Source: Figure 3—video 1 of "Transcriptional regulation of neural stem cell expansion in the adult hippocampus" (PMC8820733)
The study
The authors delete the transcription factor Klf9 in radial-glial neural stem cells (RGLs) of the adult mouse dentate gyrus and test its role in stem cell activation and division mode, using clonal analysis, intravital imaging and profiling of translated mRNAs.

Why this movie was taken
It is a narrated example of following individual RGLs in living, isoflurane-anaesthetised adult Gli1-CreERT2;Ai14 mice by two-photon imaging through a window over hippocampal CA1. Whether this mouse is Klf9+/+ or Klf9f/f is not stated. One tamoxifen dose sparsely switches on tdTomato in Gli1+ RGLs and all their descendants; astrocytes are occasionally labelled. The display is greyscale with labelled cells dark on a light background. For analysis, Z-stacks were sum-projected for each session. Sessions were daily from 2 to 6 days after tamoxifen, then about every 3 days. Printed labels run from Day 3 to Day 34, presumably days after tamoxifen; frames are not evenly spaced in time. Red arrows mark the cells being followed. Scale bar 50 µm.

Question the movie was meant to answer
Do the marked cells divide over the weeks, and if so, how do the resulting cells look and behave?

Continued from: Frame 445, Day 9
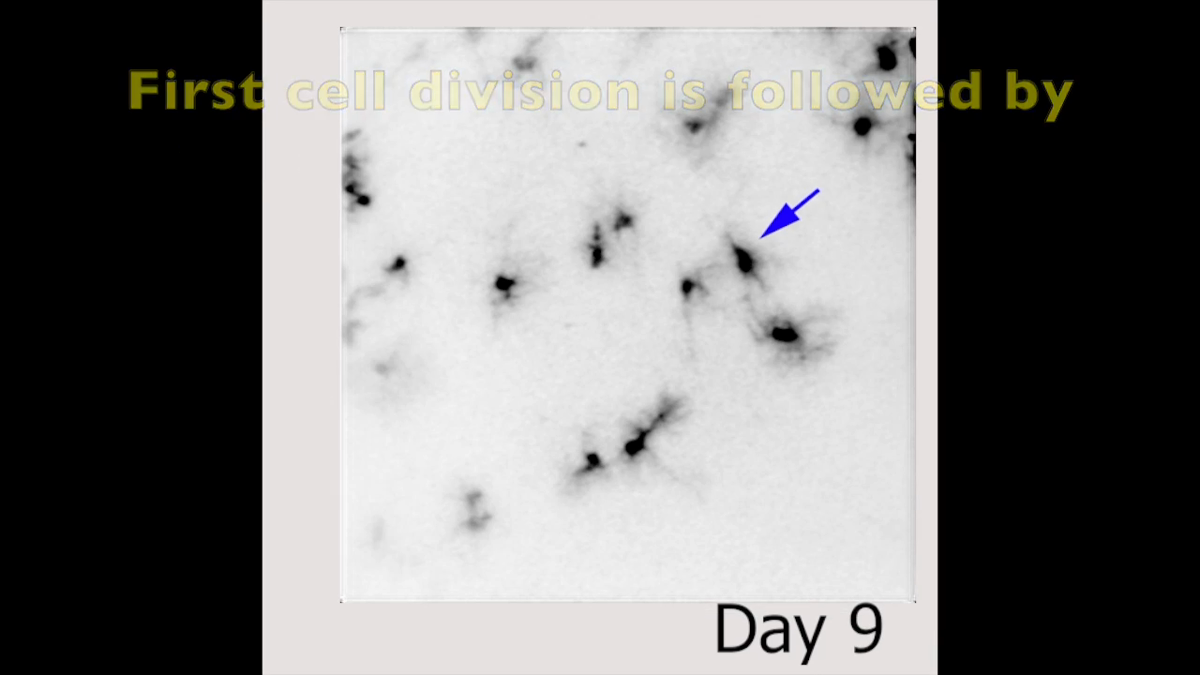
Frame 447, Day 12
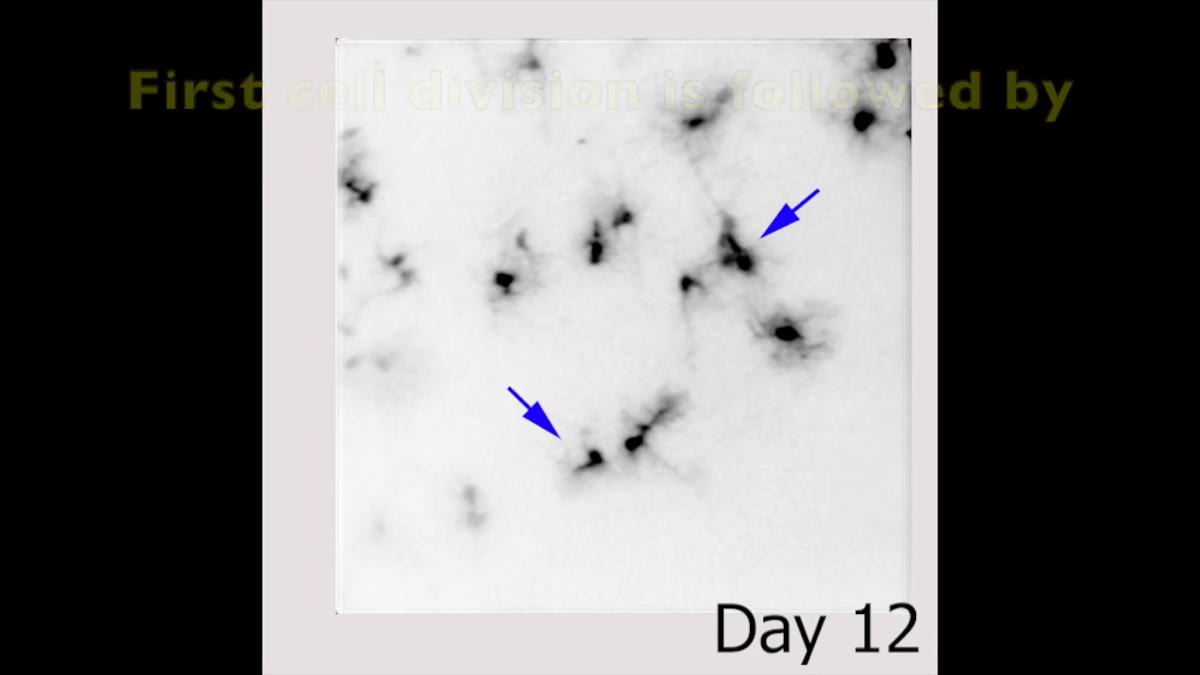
The arrowed stem cell has very probably divided. Since Day 9 its single elongated body has given way to a tight cluster: a rounded soma near the original site, an elongated body against it, a lobe to the side and a fainter one beyond, with a process tapering away. Both labelled neighbours keep their places and have not brightened, so migration of either, or higher gain, is an unlikely explanation. The number of cells is uncertain: two daughters plus a thick process base would need one division, while three or four somata would need two or three since Day 6.

An unmarked cell near the far edge of the field gives a clearer case. It was one compact soma in every session from Day 3 to Day 9, and now two somata lie about 9 µm apart at that site, each with fine processes. No labelled cell nearby has vanished to supply the second, so a division there is very probable too.

Daughter fates cannot yet be read from shape at either site. The newly arrowed cell beside the angled radial cell still shows one soma with a thick side extension, so its division is not established.

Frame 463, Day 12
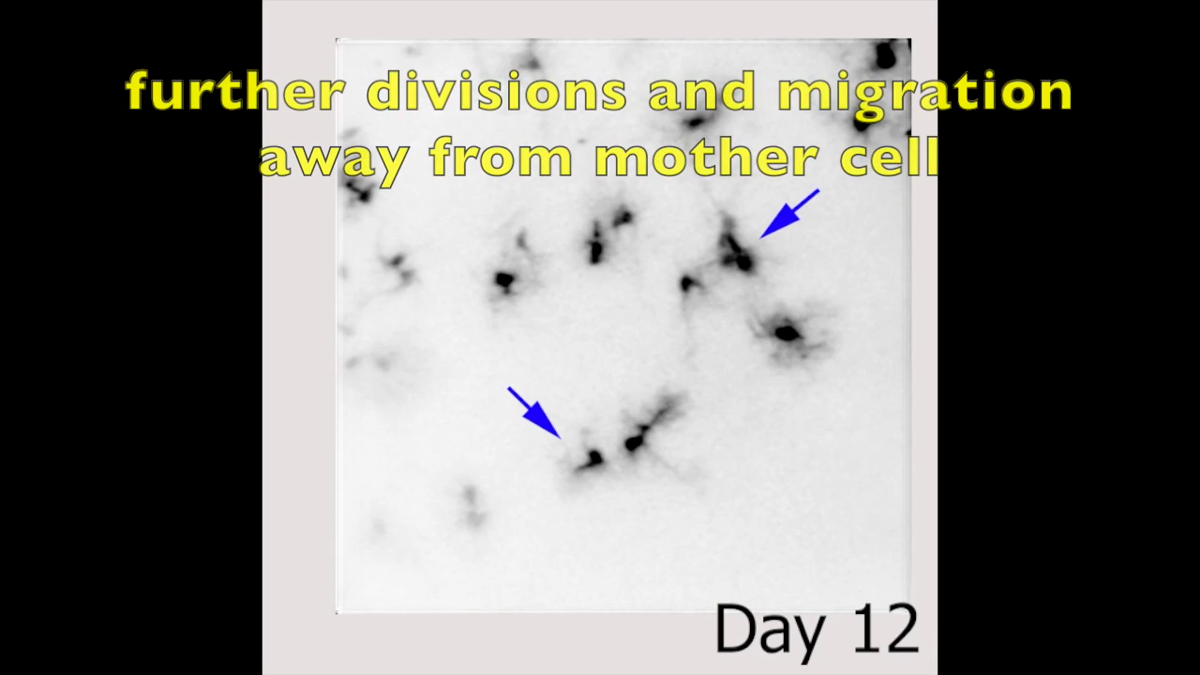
The cells have not advanced in time: this is the same Day 12 session, with the cluster still tightly packed and the second arrowed cell still a single soma with its side extension. The authors' completed sentence says the first division is followed by "further divisions and migration away from mother cell". This supports reading the cluster as a growing clone, but does not say which session holds the first division or how many cells are here now. No migration is visible yet, since the cluster's bodies still touch.

In other work, repeated division and dispersal along the subgranular zone are typical of intermediate neuronal progenitors and neuroblasts, while the radial stem cell stays anchored by its process. If this clone follows that pattern, a process-bearing soma should remain near the original site while process-poor daughters move off. That would favour a neurogenic, asymmetric first division over two stem cells, although tdTomato alone cannot assign those fates.

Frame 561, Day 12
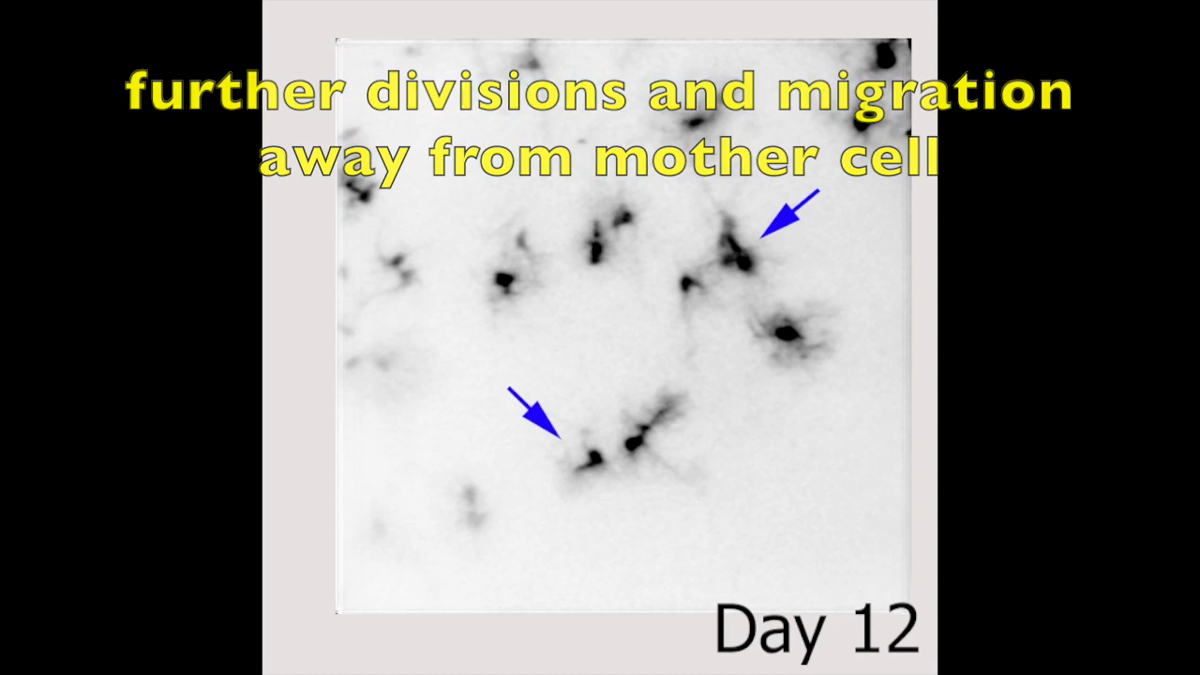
The cells have not advanced in time: this is still the Day 12 session, and both the tight cluster and the second arrowed cell are unchanged, so there is no new evidence of division or migration.

The two fainter labelled somata near the field's edge, outside the arrowed group, show why an earlier baseline matters. They lie almost touching, each with fine processes, and taken alone could be two separately recombined neighbours or a pair overlapping in depth. The same site held one soma in all five earlier sessions, however, so they are more probably sisters. Late reporter expression in a silent neighbour is the main alternative. They are of similar size, but the one nearer the original position is the brighter, and neither shows an obvious radial process, so similar size alone does not make the division symmetric.

The next session should test both sites: real daughters should separate or multiply, whereas a thick process base should stay attached to its soma.

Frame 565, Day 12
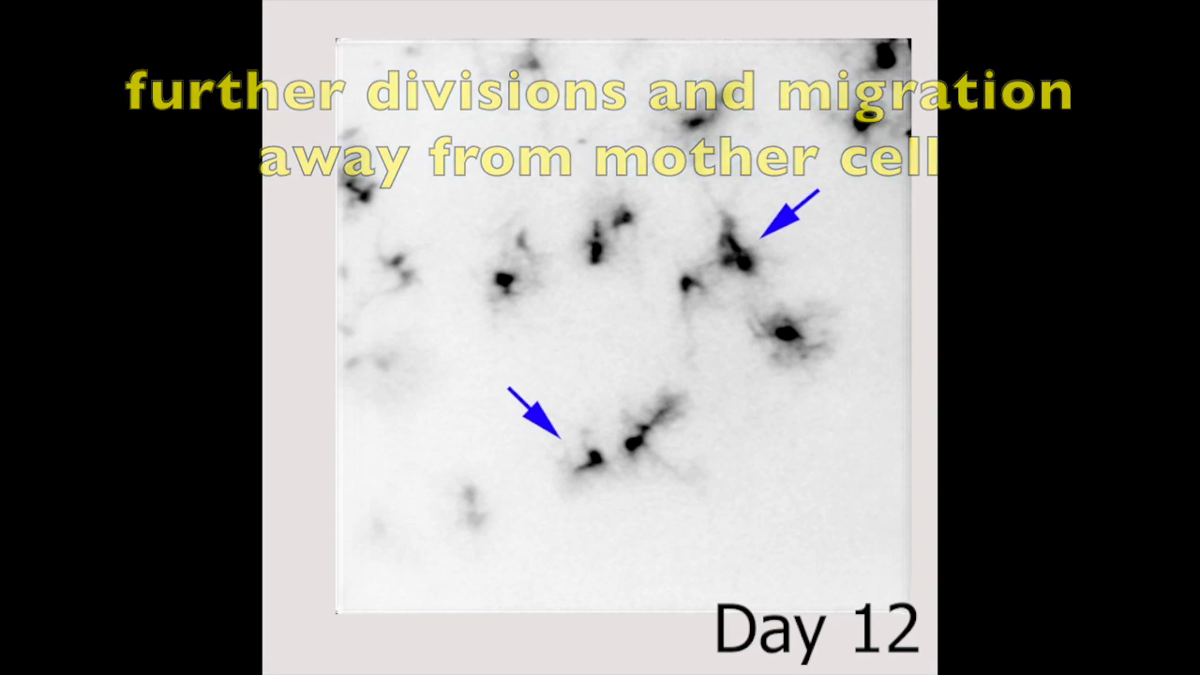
The cells have not advanced in time: this is the same Day 12 session, and the tight cluster and the second arrowed cell are both unchanged, so the count of daughters and any migration remain unresolved.

The session does show how uneven activation is within one patch of niche. The clustered clone has very probably divided by Day 12, while the strongly labelled cell a short distance away, with its halo of fine processes, still shows a single soma, and the angled radial cell keeps its scaffold. These cells share the same circulation and anaesthesia, so a body-wide signal alone would not easily explain the difference. Differences inside each cell, or very local cues, probably matter; Klf9 level is one candidate, but tdTomato does not report it and this mouse's genotype is not stated. The haloed cell could also be an astrocyte, which would make its failure to divide uninformative about stem cell quiescence.

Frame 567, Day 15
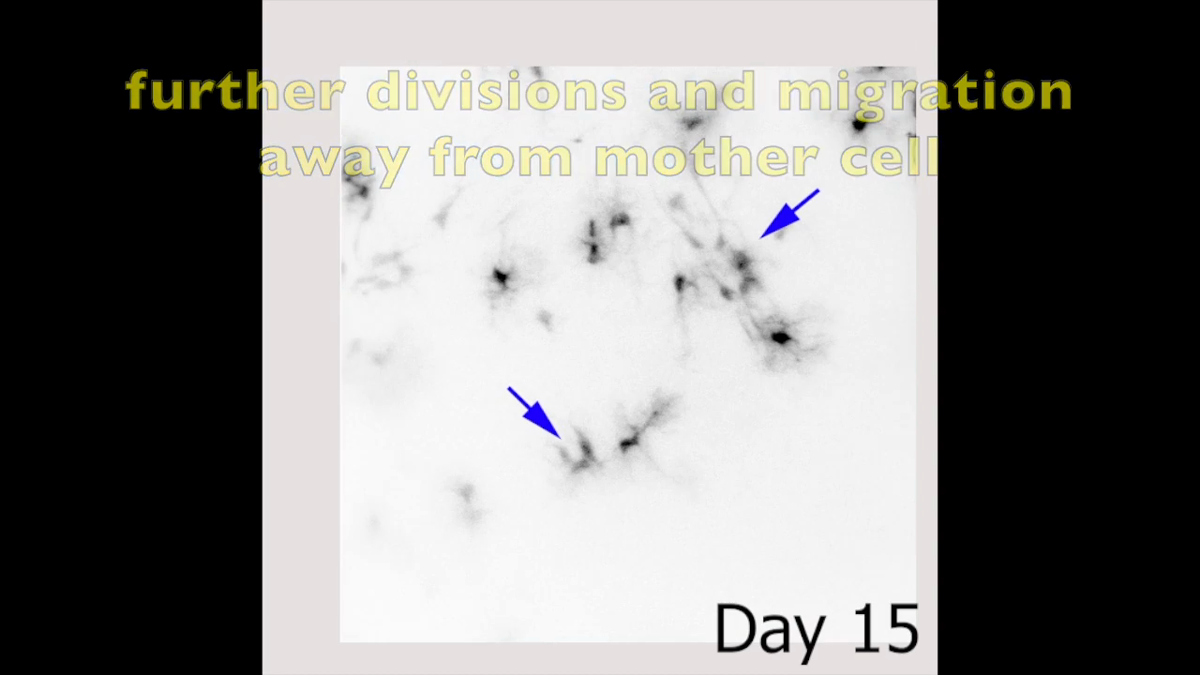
The arrowed clone has expanded and begun to spread. The tight Day 12 cluster has become about six separate labelled bodies, two near the original site and others several soma widths away, so its lobes were not just a thick process base. If all six descend from the one cell followed since Day 3, they required at least five divisions over at least three rounds. That pace fits progenitors, which in this lineage divide again after about 1.4 days on average in young adults [PMC10154232]. Both neighbours keep their places, though late-labelled cells could contribute a few bodies.

The unmarked pair at the far edge has followed the same course: about five slender bodies now lie in a loose ring at that site. Spindle shapes and dispersal at both sites suit neuronal progenitors and neuroblasts, and contrast with the authors' symmetric example, where daughters stay put. Weaker tdTomato in the outer bodies could reflect smaller volume or dilution through division, since the haloed cell stays strong. No soma clearly retains a radial process, leaving the mothers' survival unresolved.

Beside the angled radial cell, the second arrowed cell's compact soma has given way to several slender, upright bodies or processes, suggesting division without settling it.

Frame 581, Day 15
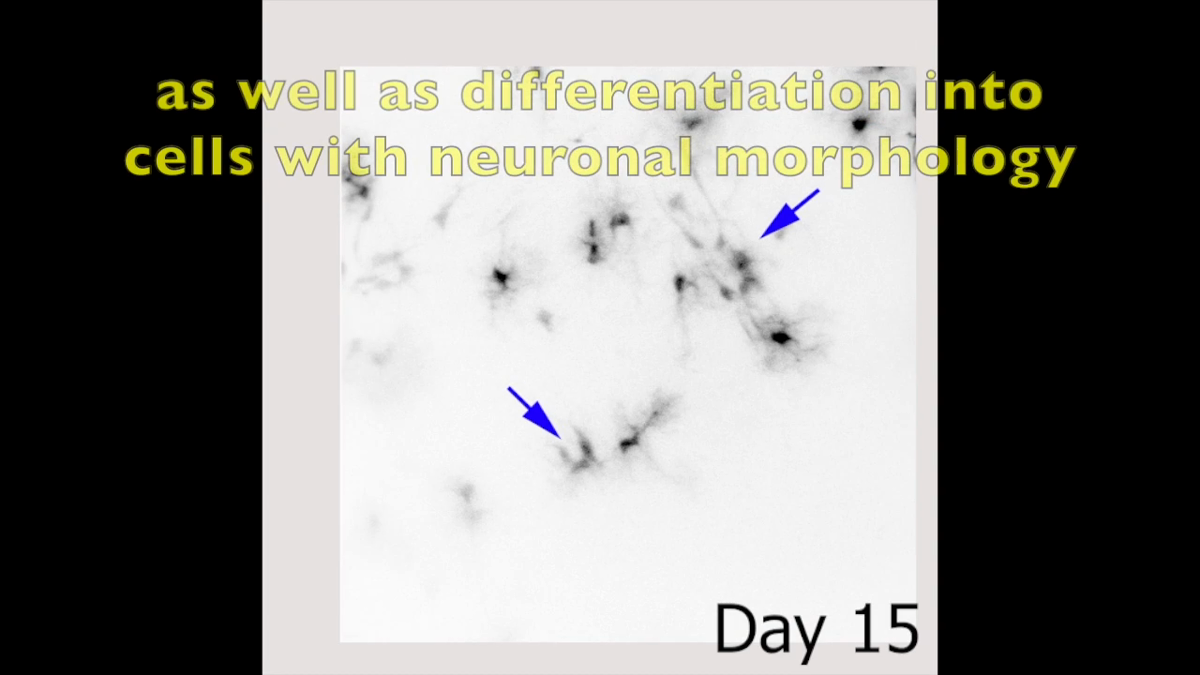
The cells have not advanced in time: this is the same Day 15 session, and both arrowed groups are unchanged. The authors now add "differentiation into cells with neuronal morphology", which fits the neurogenic reading of the spreading clone, though it does not say which cells, or which session, show it.

With the text briefly gone, a long thin process can be followed from the clone's outer bodies toward a separate labelled cell with a brush-like arbor. Some of the fibres I attributed to the clone may therefore belong to that cell, so they are weaker evidence for neuroblasts than I implied.

In other work, newborn granule neurons pass from short processes along the subgranular zone to one apical dendrite that branches in the molecular layer. The clone's small, elongated bodies would fit the earlier stage, but no such dendrite can be assigned to them yet. Dendrites pointing along the viewing axis would be foreshortened, and tdTomato does not report neuronal identity.

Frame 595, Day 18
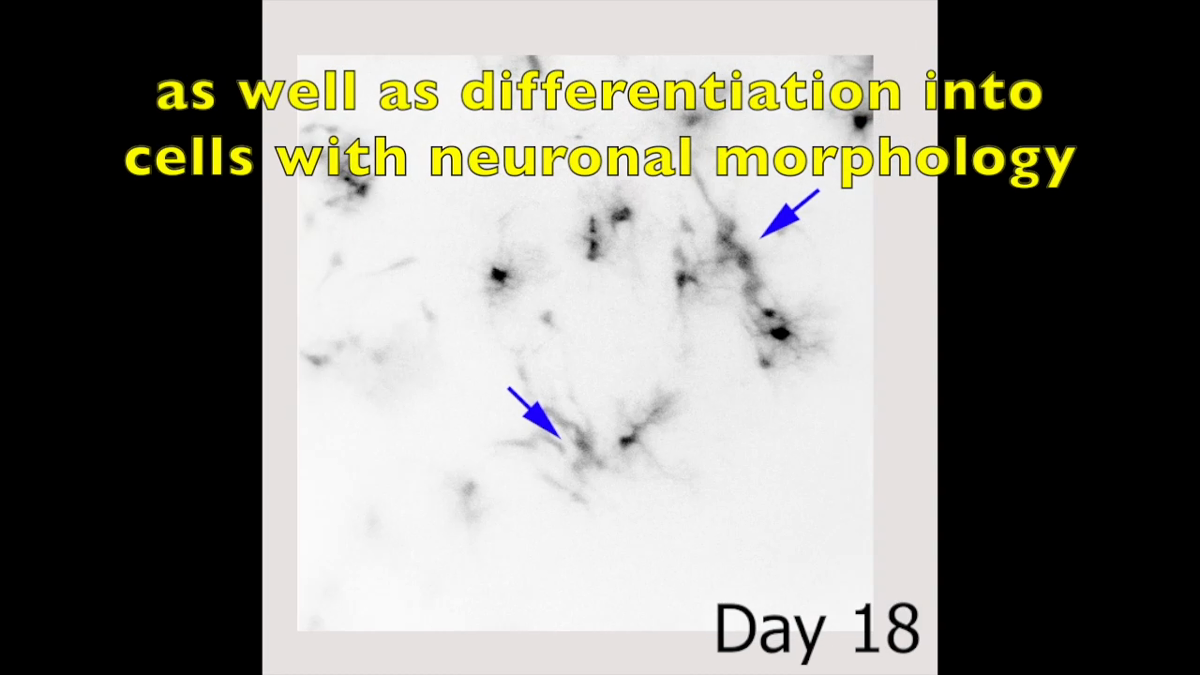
The second arrowed clone has now very probably divided repeatedly and begun to disperse. The few upright forms of Day 15 have become a loose fan of slender, tapering bodies, some several soma widths from the origin, while the angled radial cell beside them keeps its soma and process. Too many separate bodies are present to be branches of one cell. Their spindle shapes resemble migrating neuroblasts, though some could be process segments, so I cannot give a count.

The first clone has rearranged into a nearly continuous chain of bodies, probably mixed with bundled processes, reaching toward the haloed cell. Several of its scattered outer bodies are no longer at their Day 15 positions. The unmarked clone at the far edge has broken up faster still: of its loose ring only one spindle-shaped body remains near the origin. Migration probably explains both changes, but death of some cells and birth of others would look similar three days apart.

Two compact bodies have appeared beside the still-strong haloed cell. They could be arrivals from the chain or its own daughters, so its apparent failure to divide is now less certain. Mature dendritic trees are still not assignable to any clone.

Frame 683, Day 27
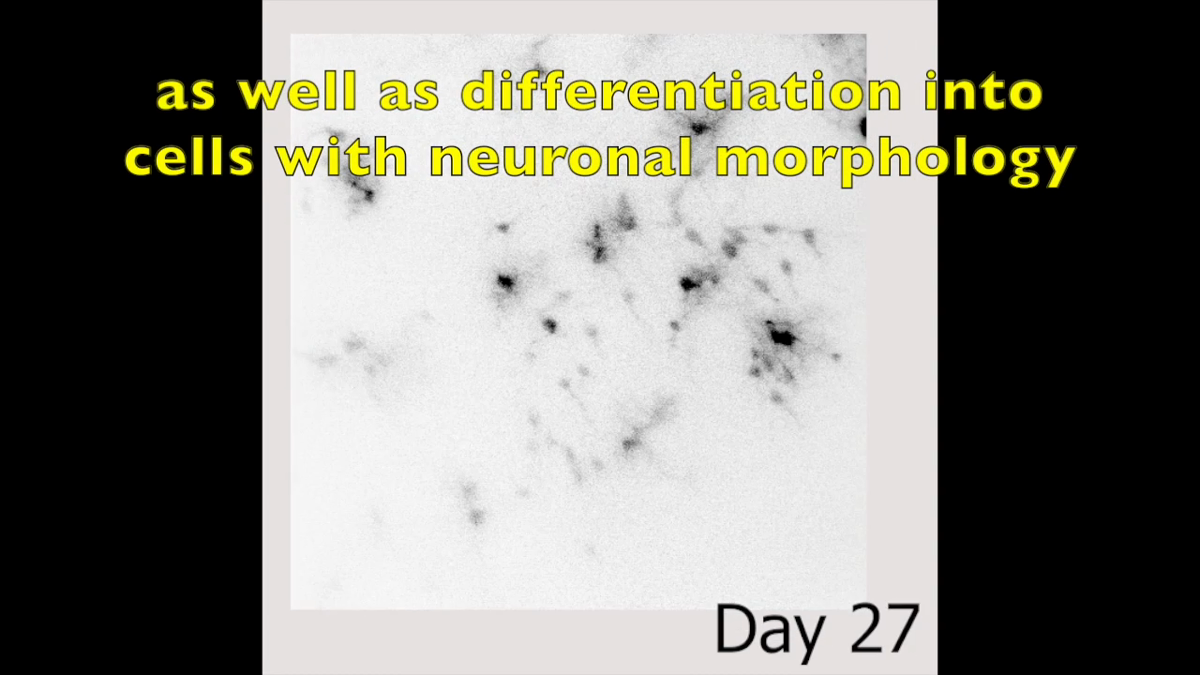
Both arrowed clones have dispersed, and their cells now look more like settling immature neurons than migrating progenitors. The second clone broke up first: by Day 21 its fan of thick spindles had given way to sparse small bodies, some well away from the origin. The first clone's chain opened into strands by Day 21 and was lost by Day 24. By Day 27 many small, rounded somata lie apart, some with a thin process. In other work, newborn granule neurons stop migrating and round up like this before elaborating a dendrite, though full trees are not visible; they may run along the viewing axis or be lost in the noisier signal.

One soma between the clones shows settling most clearly. It has kept its place since Day 15, and between Days 24 and 27 its signal roughly triples while most other cells gain a third or less. Reporter accumulation in a maturing cell would explain this, although a shift in depth could contribute.

About half a dozen bodies now crowd beside the haloed cell, either arrivals or its own daughters. That cell and the angled radial cell persist, but no obvious radial mother remains at either arrowed clone's origin, so the mothers may have been consumed or simply be unresolved.

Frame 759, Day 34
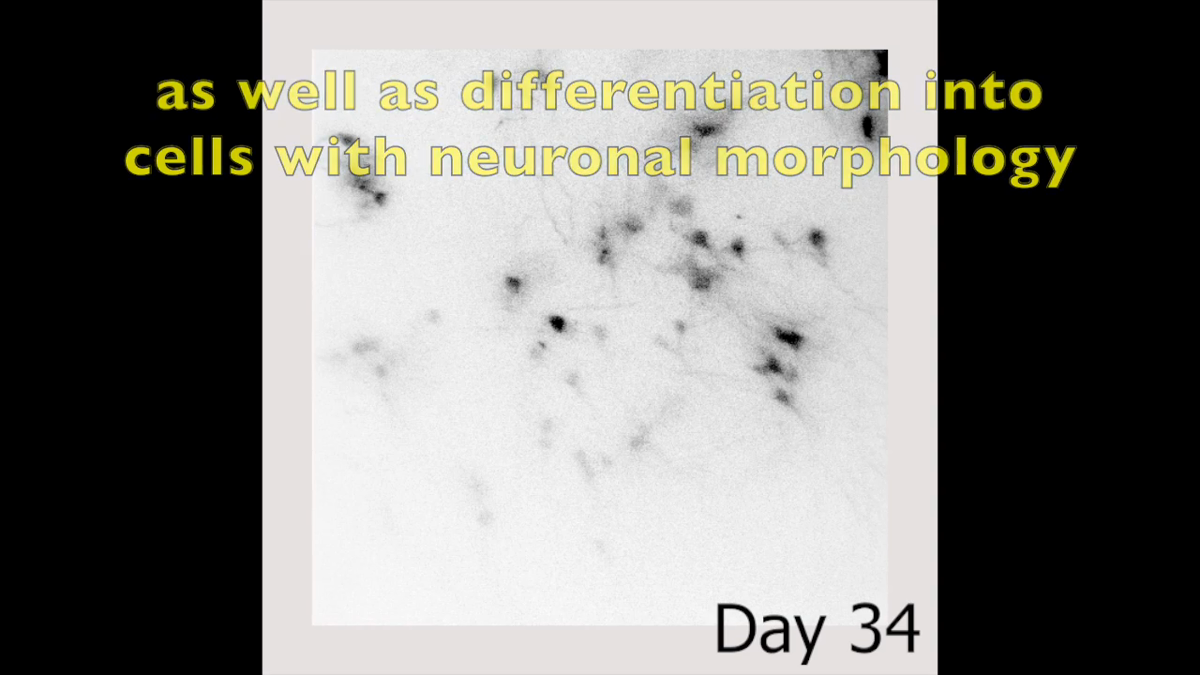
The surviving progeny appear to be settling and maturing into neurons, with fewer, more strongly labelled somata and long fine processes. From Day 27 to Day 30 most cells hold their places to within a few micrometres, and several are rounded or teardrop-shaped with a thin trailing process, so migration has largely ended. The bodies beside the haloed cell thin in steps: about six on Day 27, four on Day 30, and three on Day 34, one with a side lobe that could be a fourth pressed against it. By Day 34 several scattered somata nearby are also gone, and thin fibres cross the tissue. In intravital imaging of this lineage in young adults, over two fifths of deaths came more than seven days after a cell's birth [PMC10154232], so selective survival is plausible, but no dying cell is seen.

Sampling depth probably also changed. Several surviving somata roughly double in signal without a consistent gain in size, while the angled radial cell and its neighbours fade and the haloed cell loses most of its fine processes. None of these alone is good evidence of growth, differentiation or loss. Few fibres can be traced to a soma, leaving the dendrites suggestive, and whether either clone kept a stem cell remains unresolved.

